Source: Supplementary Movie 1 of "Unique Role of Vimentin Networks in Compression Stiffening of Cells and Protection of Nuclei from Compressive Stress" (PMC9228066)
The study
The authors examine how single cells, isolated nuclei and purified cytoskeletal networks (F-actin, microtubules, vimentin intermediate filaments) respond mechanically to compression, comparing fibroblasts with and without vimentin.

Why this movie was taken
To watch the vimentin network in a living cell while an atomic force microscope (AFM) presses on it. The cell is an NIH 3T3 mouse fibroblast expressing GFP-vimentin; the grey-scale signal is GFP fluorescence, so bright strands are vimentin. The paper describes a cage-like vimentin network surrounding the nucleus; the nucleus itself is not labelled. Single panel, 16 frames, 520 by 440 pixels, recorded simultaneously with AFM compression. The related still images are from just before and after a 50 nN force. The AFM tip is not labelled in the frames shown; the paper's other whole-cell compressions used a 25 µm sphere, but the tip used here is not specified. Frame interval, scale and the frames at which force is applied or removed are not given.

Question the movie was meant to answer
How does the vimentin network, particularly around the nucleus, respond, if at all, when the cell is compressed from above?

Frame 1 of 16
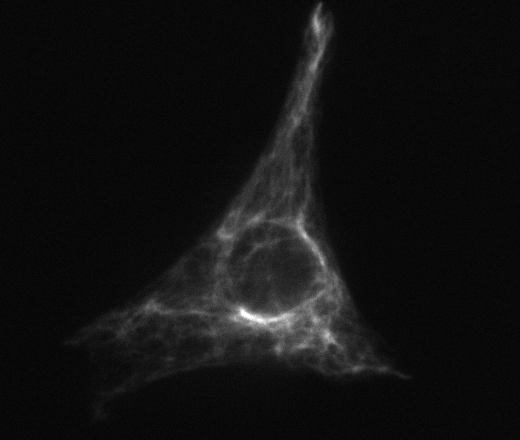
This fibroblast carries a continuous vimentin network that ties its nucleus to its spread extensions. GFP-vimentin runs as near-parallel bundles along the one long process and opens into a looser mesh in the broad, spread part of the cell. Between them it wraps the unlabelled nucleus, which appears as a rounded, dim space. The cage is uneven: its thickest bundle curves along the nuclear edge facing away from the long process, and another lines one flank, while the opposite flank has only diffuse, thinner filaments. A few fine strands cross the nuclear area, so some vimentin lies over or under the nucleus as well as beside it.

In other work, vimentin filaments stretch far without breaking, stiffen under strain, and couple to the nuclear envelope through plectin and nesprin-3, so such a cage can share load and limit nuclear deformation. Pressing from above should flatten the nucleus and push it outward against this cage; the movie asks whether the filaments stretch, shift, bundle or give way.

For now the cage is closed around a smoothly rounded nucleus, with no visible gap or buckled bundle. That would fit an unloaded cell, but a single frame cannot show whether the AFM is already pressing.

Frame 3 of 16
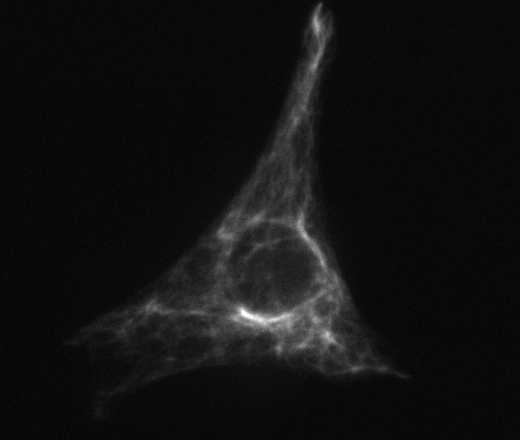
The vimentin cage holds its shape over these frames, so the fibroblast gives no sign yet of a mechanical response in its network. The nuclear outline keeps its width and roundness, the thick bundle and the flank bundle keep their curvature, and even the small loops of mesh beside the nucleus persist as the same loops.

One change does occur around the nucleus: between frames 1 and 2 the diffuse GFP glow over it and the neighbouring mesh drops by 7 to 9%, while the middle of the long process keeps its brightness. At the same time a faint halo of light just outside the cell body becomes stronger. Bleaching would dim the whole cell, and loss of vimentin should change strands as well as the diffuse glow, so neither fits. Probably something about the height of the cell top or of the unlabelled tip above it changed, for example a tip close to the cell in frame 1 moving away.

Because the filaments do not move as this happens, the network was not visibly strained in frame 1. Its stability fits crosslinks and anchorage that resist reshaping by motors and cytoplasmic flow, although a quiet network is also expected if these frames are closely spaced.

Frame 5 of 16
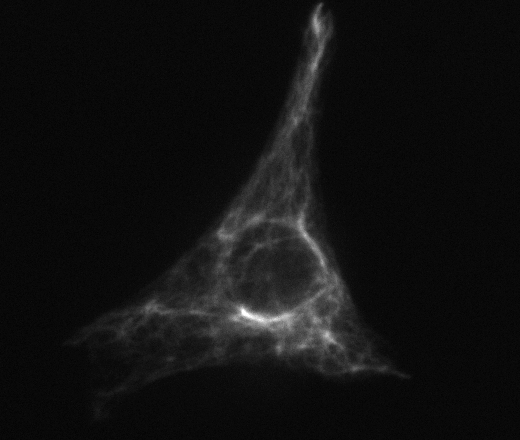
The vimentin cage is still holding its shape, so the fibroblast shows no clear mechanical response. The nuclear space keeps its width and rounded outline, the bundles lining it keep their curvature, and the end of the long process stays in place. The strands crossing the nucleus and the mesh beside it are as sharp as before, so neither tension nor a change in cell height is apparent.

Two slow trends run in the background. The whole network dims a little, the long process included, which is ordinary bleaching of GFP. The weak flank of the cage and the strand arching over the nucleus creep together toward the reinforced flank, but by less than half a percent of a nuclear width. Such a coherent drift suggests that nucleus and cage move as one connected unit, probably under the cell's own contractile and motor forces. It is far too small and gradual to be read as loading.

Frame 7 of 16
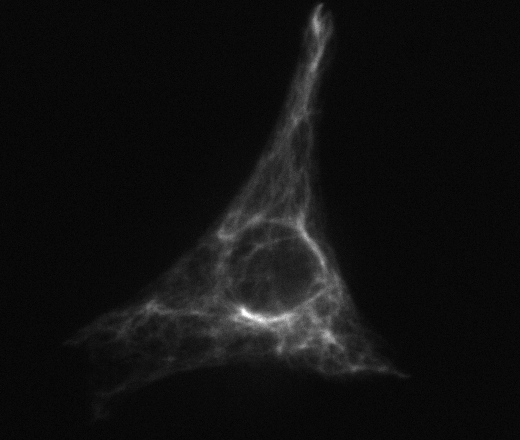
The vimentin cage still keeps its overall shape, so the nucleus shows no sign of being flattened or pushed outward. The thick bundle and the flank bundle hug the same nuclear contour, the fork of strands where they approach each other is unchanged, and the neighbouring mesh loops remain as distinct as before.

The only movement is the same slow creep of the weak flank and the arching strand toward the reinforced flank, now about half a percent of a nuclear width in total, against steady dimming by bleaching. A nucleus spreading under a tip should push opposite sides of the cage apart, whereas here the cage and the strand over the nucleus move the same way together. This is therefore more likely the cell's own slow movement, or relaxation after some earlier disturbance, than compression. Either no load is acting, or a steady one is being borne without further sideways strain.

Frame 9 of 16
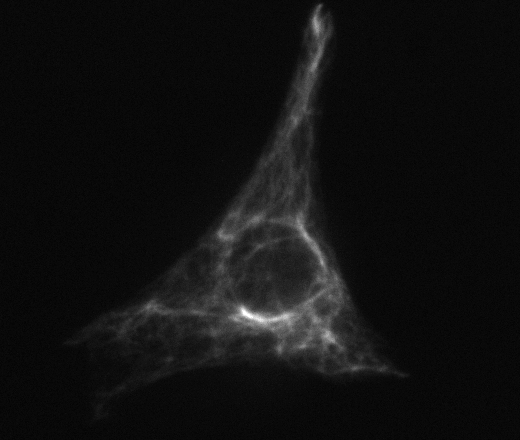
The vimentin cage still holds its shape halfway through the movie, with no bulge, gap or abrupt displacement that would show a flattening nucleus pushing against it. The thick bundle, the flank bundle and the arching strand across the nucleus keep their paths, and the mesh beside the nucleus keeps its main junctions and loops.

The fine filaments are equally steady: the thin stretch of cage running from the thick bundle toward the flank is neither tauter nor looser, and the fainter look of strands over the nucleus matches the gradual bleaching of the whole cell. The slow creep of cage and nucleus continues but remains below one percent of a nuclear width. There is thus no sign of gradually building tension.

The persistent junctions suggest that crosslinks and attachments are holding the network together, but its resistance to compression cannot be judged without knowing when the tip presses. A purely vertical change could also escape this view from above.

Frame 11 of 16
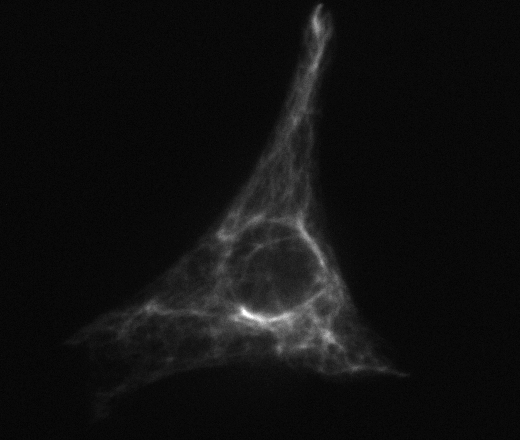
The vimentin cage still encloses the nucleus without widening, opening or bending, so the fibroblast remains in the same quiet state. The thickest bundle keeps the slightly angled course it already had in the preceding frames, with its brightest part meeting the rest at a shallow angle. The flank bundle, the neighbouring mesh loops and the strand arching over the nucleus hold their places.

This long stillness is useful. From frame 2 to frame 11 the cage has moved by less than one percent of a nuclear width, gradually, while its signal declined by about 7% through bleaching. That is what this cell's vimentin does with no new disturbance, so any sudden step in position, or any brightening against the bleaching, would stand out from it. It does not reveal whether the tip is away from the cell or resting lightly on it.

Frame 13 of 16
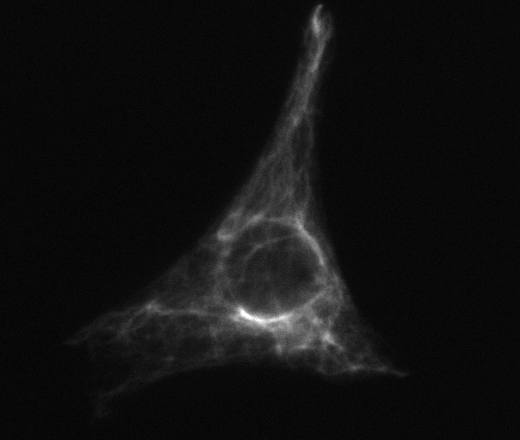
The cage around the nucleus now shows its first mechanical response, as if the nucleus were pressing outward against it. A vertical change comes first: at frame 12 the diffuse signal over the nucleus and nearby network brightens by several percent, reversing the bleaching trend, and the faint halo outside the cell body weakens, while the nuclear space is no wider. This is the reverse of the change between frames 1 and 2. The tip is probably arriving, lowering the cell top or sending more fluorescence back toward the lens.

At frame 13 the cage itself responds. The flank bundle, nearly straight in frame 12, bows outward, the opposite flank and the thick bundle also move out, and the nuclear space becomes nearly 2% wider than in frame 11. The vimentin around the nucleus and at the base of the long process brightens into a haze that makes mesh loops harder to separate.

The tips of the extensions keep their place and sharpness, so refocusing of the whole cell does not explain this. The nucleus most likely flattens and spreads a little, bending the bundles and moving filaments in height. The cage stays closed, so it is deforming without visible rupture.

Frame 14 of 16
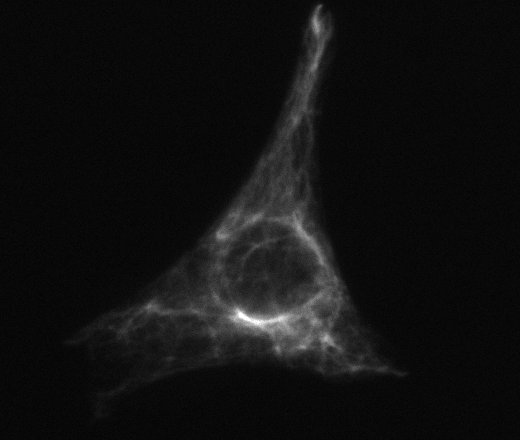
The nuclear cage expands further and also shifts sideways toward its weaker side, which supports the idea that the nucleus is flattening under an off-centre load. The nuclear space is now about 3% wider than before the response began. On the thinly lined flank, a fine vimentin arc continues from the end of the thick bundle around a wider contour, about 4% of a nuclear width further out. The thick bundle slides along the nuclear edge in the same direction and moves slightly outward. The reinforced flank gives back most of its bowing, although its bundle looks softer and partly split.

The strand arching over the nucleus moves too, by about 3% of a nuclear width toward the weak flank, and becomes crisper. Since it travels with the weak flank, the nucleus is probably being displaced as well as spread. Either the cage gives way where it is thinnest, or the tip is pushing from the reinforced side.

The network beside the nucleus follows by a smaller amount and the tips of the extensions hardly move, so the strain fades with distance. No gap opens in the cage. Pressing could bring overlying filaments into focus, so the new arc may be existing vimentin coming into view, but the joint movement of separate strands is too large and coherent to be a focus change alone.

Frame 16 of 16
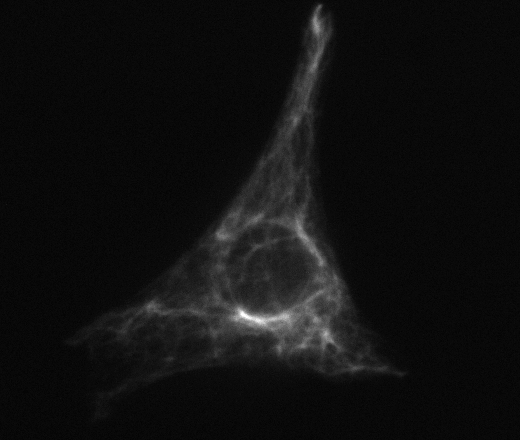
The vimentin cage springs back in size but not in position. It stays expanded and creeps slightly further toward the weak flank in frame 15. Then within one frame the nuclear space returns to its earlier width, the flank bundle straightens, the wider arc on the weak flank fades, and the mesh beside the thick bundle loses its haze so that its loops reappear.

The simplest reading is that the tip lifted, at least partly, and the nucleus regained height, drawing in its sides. The halo outside the cell body returns only in part, so the tip may still be close; the force timing is not given. Such a fast return fits elastic recoil of a connected structure better than filament disassembly and regrowth, and makes new bundling an unlikely source of the frame 14 arc.

The cage nevertheless ends about 2% of a nuclear width nearer the weak flank than in frame 11: the flank bundle lies inside its former line, and the arching strand has recovered only about half of its shift. Because the tips of the extensions stay put, the nucleus and nearby network have moved within the cell. This residual shift could reflect slow viscous relaxation, slipped attachments or a tip still pushing, and the movie ends before it can show whether it fades. Without a vimentin-free cell, it also cannot show how much of the recoil vimentin provides.

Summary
This fibroblast's vimentin network encloses the nucleus in an uneven cage and continues as bundles into the cell's extensions. In other work, nesprin-3 on the nuclear envelope binds plectin, which can interact with intermediate filaments (PMC3296292), so the nucleus and cage can deform together. Between frames 1 and 2 the diffuse glow over the nucleus drops without any filament movement. From frames 2 to 11 the cage keeps its shape, creeping by less than one percent of a nuclear width while GFP slowly bleaches. At frame 12 the nuclear region brightens and the halo outside the cell weakens, probably as the tip arrives. At frame 13 the cage widens by nearly 2% and the flank bundle bows outward; by frames 14 and 15 it is about 3% wider. The cage and the strand arching over the nucleus also shift toward the thinly lined flank. At frame 16 the nuclear space returns to its earlier width in a single frame, but the cage stays displaced by about 2% of a nuclear width. The tips of the extensions hardly move throughout. The nucleus probably flattened and was pushed sideways under the tip, then regained its height when the load fell. Times can be given only as frame numbers.

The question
The movie answers the question partly. The perinuclear cage expands slightly, stays closed and recovers its size within one frame, as frames 13 to 16 show against the steady frames 2 to 11. It does not recover its position by the end. This fits a connected network that deforms and moves with the nucleus without visible rupture. The tips of the extensions keep their place and sharpness, so refocusing of the whole cell is not the cause, although local changes in height probably alter which filaments are seen. Force timing is not given, and neither nuclear height nor filament strain is visible. Part of the brightening could be light returned by the tip. Without a vimentin-free cell, the movie cannot show whether vimentin drives the recovery or simply follows the nucleus.

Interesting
First, the cage moves outward most on its thinly lined flank in frames 14 and 15, and the strand over the nucleus moves the same way. Local vimentin density may direct where a compressed nucleus goes. I am confident of the movement but not of the cause, because an off-centre tip could also push the nucleus. Pressing at several positions while imaging a labelled nucleus in three dimensions would test it.

Second, the displacement fades from the nucleus through the nearby mesh to almost nothing at the extension tips. The network may dissipate strain over a short distance, or adhesions may hold the tips. I am fairly confident of the localisation, but not of its cause. In other fibroblasts, loss of plectin softens the cell and turns the vimentin meshwork into bundles (PMC12821017), so strain mapping with traction force microscopy, with and without plectin, could separate these.

Third, size and position recover differently: the cage regains its width in one frame while its sideways shift largely remains. Shape may be restored elastically by the nucleus and cage, while the attachments that position the nucleus relax slowly or slip. Confidence is moderate for the difference and low for the mechanism, because the movie ends at once and the tip may still be close. Imaging for longer after unloading, with repeated cycles and unpressed control cells, would test it.

